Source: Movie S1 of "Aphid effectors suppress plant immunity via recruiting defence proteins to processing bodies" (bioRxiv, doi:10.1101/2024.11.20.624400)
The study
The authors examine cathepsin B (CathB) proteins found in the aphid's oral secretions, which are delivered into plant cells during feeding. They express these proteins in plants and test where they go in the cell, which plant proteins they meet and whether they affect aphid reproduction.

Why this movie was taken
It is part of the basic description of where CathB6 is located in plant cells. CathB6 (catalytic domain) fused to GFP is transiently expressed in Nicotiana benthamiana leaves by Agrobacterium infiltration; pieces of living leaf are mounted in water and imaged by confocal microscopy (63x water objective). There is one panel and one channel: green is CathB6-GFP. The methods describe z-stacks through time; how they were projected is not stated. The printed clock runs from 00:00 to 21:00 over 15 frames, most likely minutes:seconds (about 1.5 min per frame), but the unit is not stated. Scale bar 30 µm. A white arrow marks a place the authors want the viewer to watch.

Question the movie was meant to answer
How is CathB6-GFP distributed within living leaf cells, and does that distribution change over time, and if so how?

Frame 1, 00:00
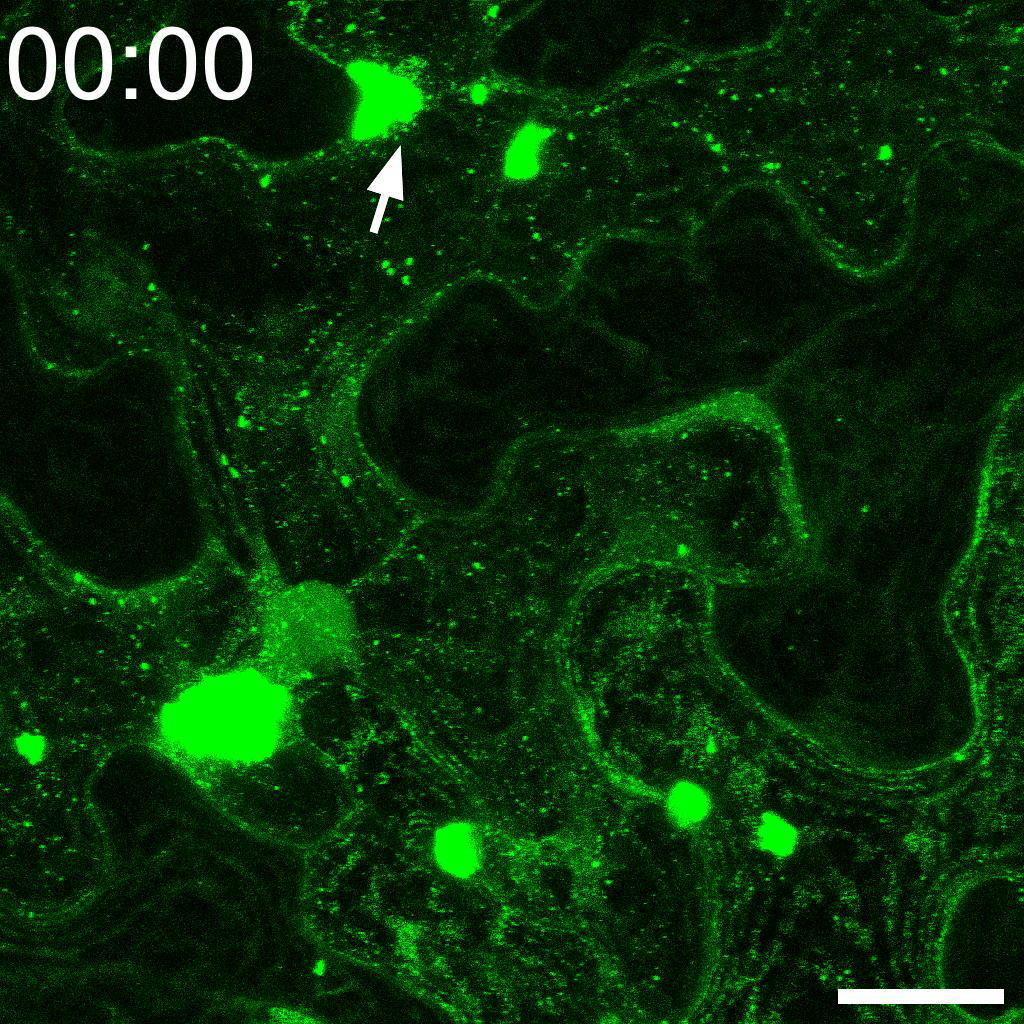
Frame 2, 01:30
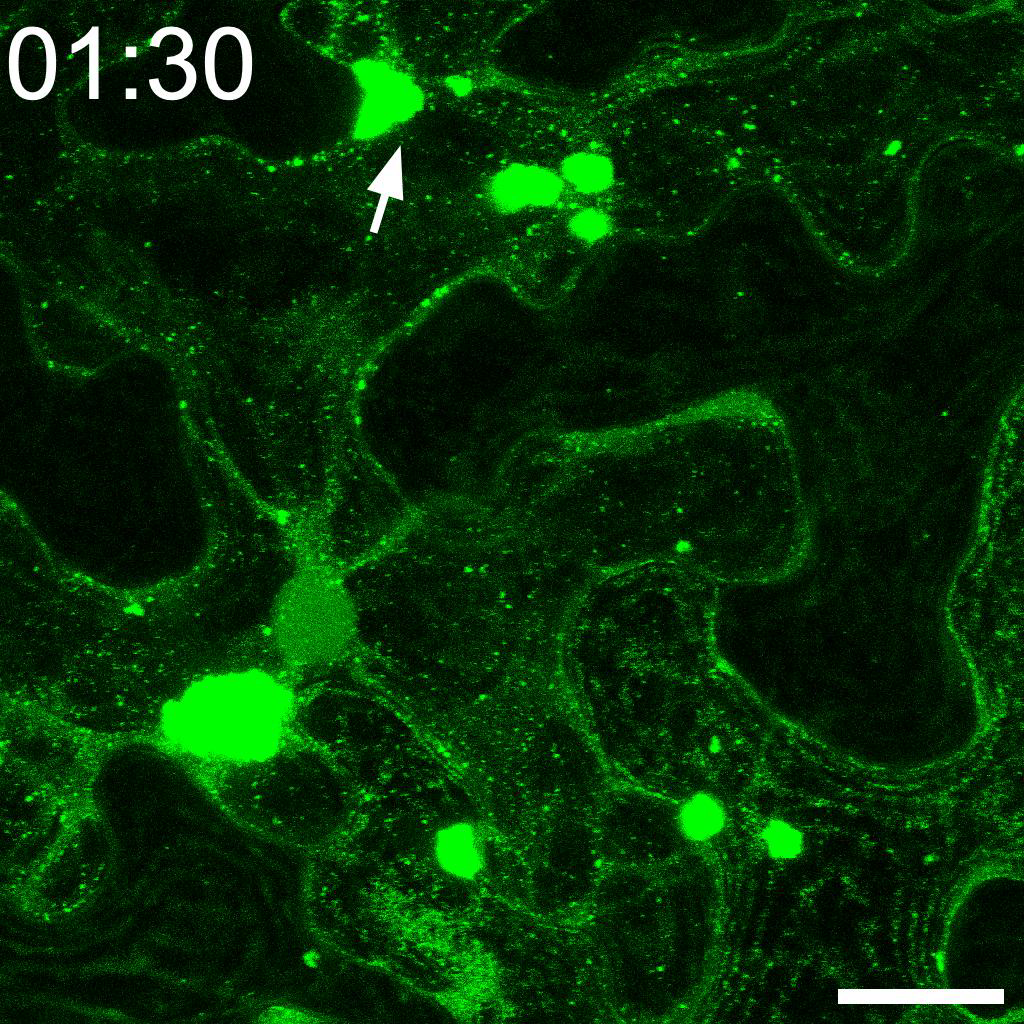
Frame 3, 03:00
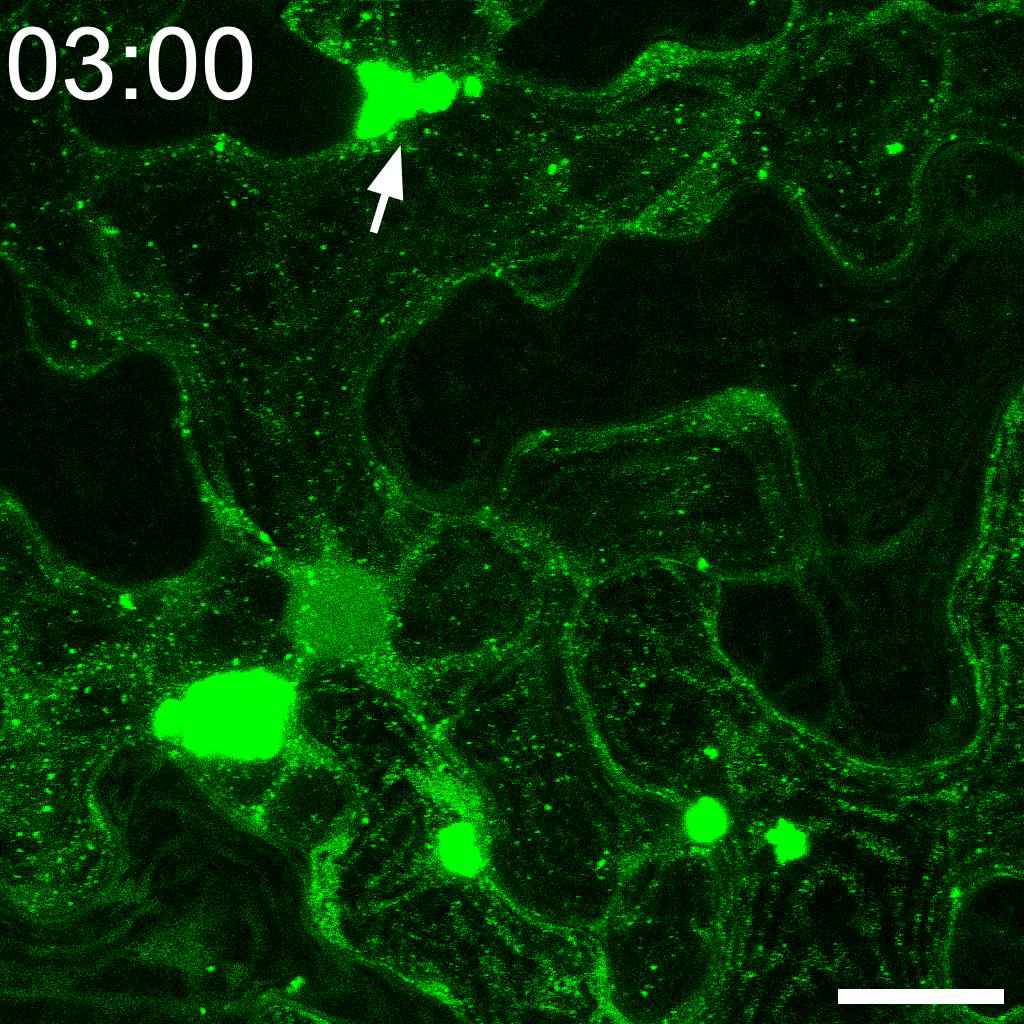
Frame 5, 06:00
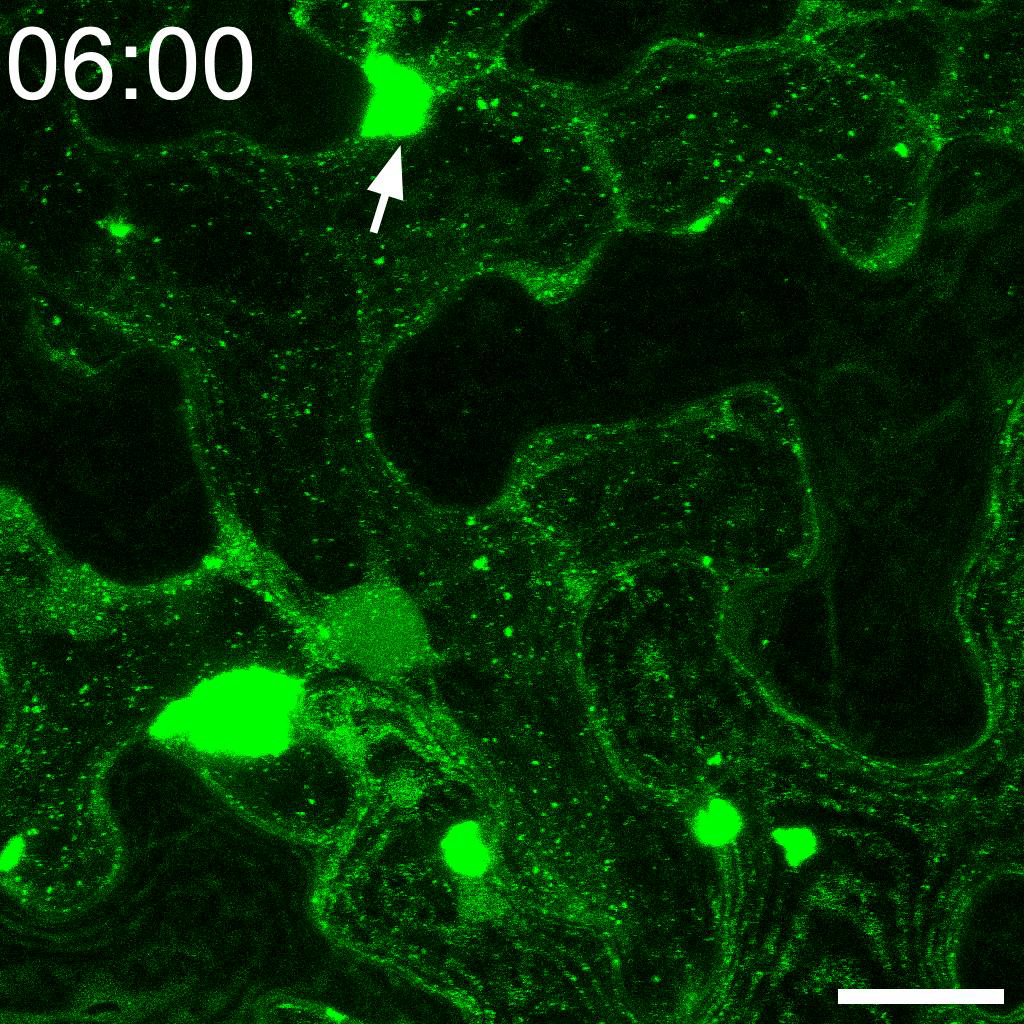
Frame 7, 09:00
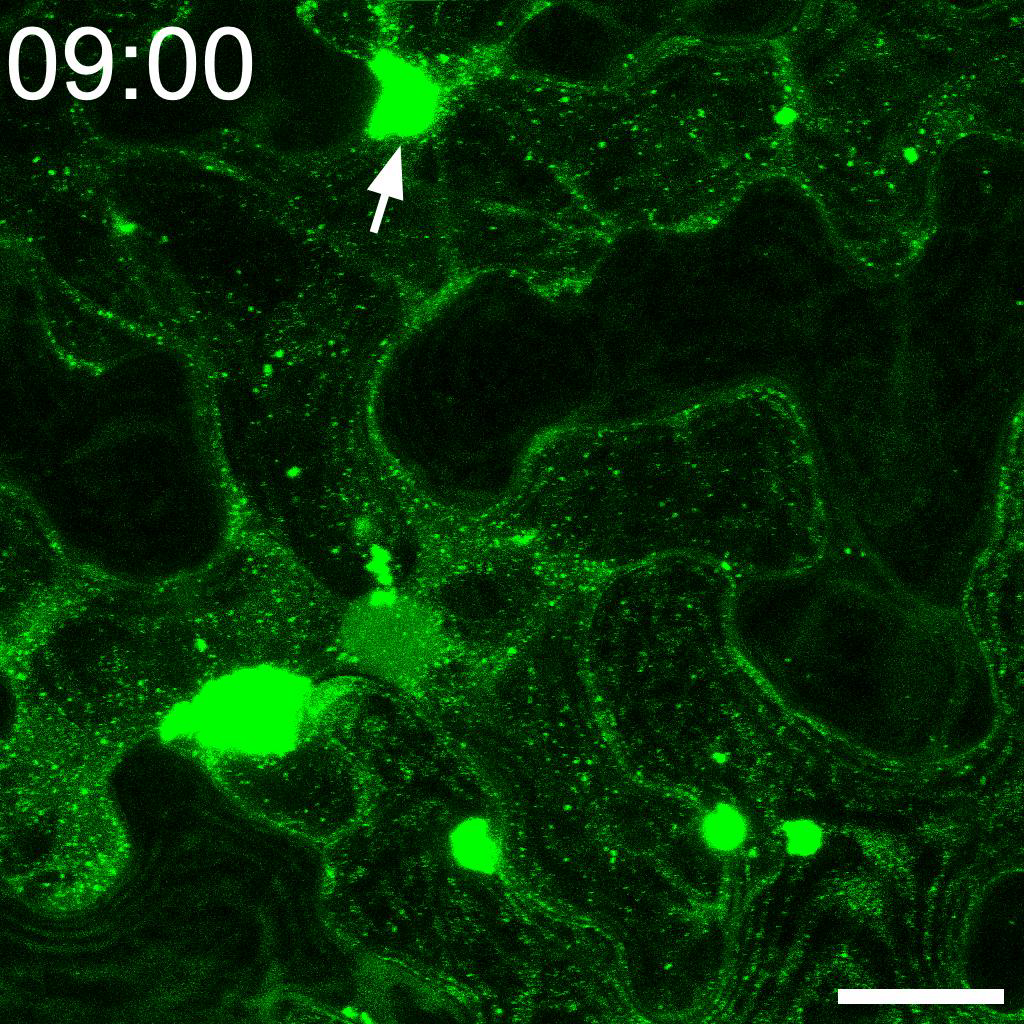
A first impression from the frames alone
The three-body cluster may be one travelling CathB6-GFP body recorded several times in a projected stack. Frames: one elongated body at 00:00 becomes three close, equally bright bodies at 01:30 with much greater combined area, and all are gone by 03:00. The notes infer arrival of other bodies. Nested parallel lines following the sloping cell margins in the lower cells look like contour lines of a cortex sampled at discrete depths, so the frames are probably z-projections. Inference: a body streaming during one stack could appear once per optical slice, which explains the excess area and joint disappearance without extra bodies or lost material. The segmented chain at 09:00 and the end-to-end pairs at 18:00 and 21:00 could have the same origin. If so, counts of mobile bodies, and apparent splitting or clustering, are overestimated. The arrowed body's lasting gain in area is not explained this way.

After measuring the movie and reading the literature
One moving protein body probably photographed several times
In one frame of one movie, a sudden cluster of bright aphid-protein bodies in a leaf cell is best explained, though not proved, as a single drifting body caught in successive focal slices that were flattened into one picture.

The decisive test could not be run: the raw slices, which would show whether the units were recorded at different depths and times, are not available. What follows concerns one event, in one of 15 frames.

CathB6-GFP gathers into bright cytoplasmic bodies that drift through leaf epidermal cells. To the right of the arrow, one elongated body at 00:00 is replaced at 01:30 by three close bodies, the largest two-lobed, and by 03:00 the cluster is gone. This is real. Travelling area rises from 1,535 to 4,944 px and disappears one frame later. Mobile area over the field is 5,957 px in that frame against 1,276 +/- 582 px in the other 14, while four stationary bodies vary by only 2.4-5.8%.

Repeated recording of one body is permitted by the acquisition: z-stacks through time, each slice taking at least 1.09 s. The pixels support flattened stacks. Nested bands along five of five sloping margins reproduce between odd and even frames (r = 0.83-0.99, against 0.18 and 0.45 on two flat patches), although agreement between movie halves is weaker. A simple model of a moving sphere gives 2.9-3.2 times its true area at 1.5 um slice spacing, close to the 3.2 seen, but the spacing was free, so this shows feasibility.

Three measurements weigh against it. The spacing of units requires 5-9 um/s at the shortest slice time, above published P-body speeds. The model also expects more units, tapering at both ends, than are seen. And the arrowed body gains 19% in frames 4-7 but 30% in frames 8-15, where one added sphere predicts 9-17% and all units about 50%; the gain cannot count the bodies that merged. I put repeated recording at 0.7 and real bodies passing through at about 0.22. For later pairs and chains the test was negative (10 of 55 neighbours, p = 0.20), so inflated counts elsewhere are not shown.

The paper uses the arrowed event to illustrate fusion. Fig. 2B is cropped around the arrowed body. When a large lobe docks at frame 3, a small body is still beside it (264 px; 226 and 341 px before). That lobe is larger than the small neighbour and probably came from outside the crop. By frame 4 the small body is no longer there, so it may have merged too or moved away. Docking is seen; the identity of the partner is inferred. This is mainly a probable imaging artefact, with a modest caution about one panel.

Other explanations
(a) Three or four real bodies stream in together and all but one leave sideways or out of the imaged depth within 90 s: about 0.22. For: active streaming, finite depth, the speed objection. Against: the area must enter and leave between single frames; no other frame of 14 has comparable mobile area.
(b) One body really fragments, then re-fuses or disperses: about 0.04. Against: 3.2-fold projected area gone 90 s later; flattening could raise projected area and saturation blocks a mass test.
(c) All frame-2 units merge into the arrowed body: about 0.04. For: gain reaches +30% later. Against: +19% early, not about +50%; weak if growth is mainly in depth.
(d) Gain change, repeated frame or noise: rejected; stationary bodies are steady.

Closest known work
Nearest: PMC12266115 (opened at matched passages), the published version; same movie and Methods, legend 'fusion of two CathB6-GFP puncta'. It states stacks; nothing on repeated recording in the passages read. What is left as new is only a caution about this one frame and panel.
PMC8153422 (opened at matched passages): DCP1 P-body tracking in Arabidopsis midvein cells, classes up to 4.39. Same: P-body motion. Differs: other cells; not about stacks.
PMC4591342 (opened at matched passages): N. benthamiana organelles and inert bodies average 0.6-1.5 um/s, MyoB compartment about 3 um/s. Same host; much smaller bodies.
PMC3953408 (opened, no match). PMC10152145, Arabidopsis processing bodies (search opening only).
Searches for repeated imaging of moving plant organelles in stacks found no direct match; the effect itself is general imaging knowledge.

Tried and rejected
Extension to later pairs and chains: 10 of 55 mobile bodies had a neighbour within 60 px against 6.6 after shuffling between frames, p = 0.20, so not shown; chains that touch count once, so power is low. Edge sharpness as a focus test: uninformative. Background histogram as a projection test: not decisive. Area gain as a count of merged bodies: cannot decide alone, because it drifts from +19% to +30%. My first wording that the gain simply fits one docking body is withdrawn, as is the claim that the small companion stayed separate: it is present in frames 1-3 and absent near the arrowed body in frames 4-5.

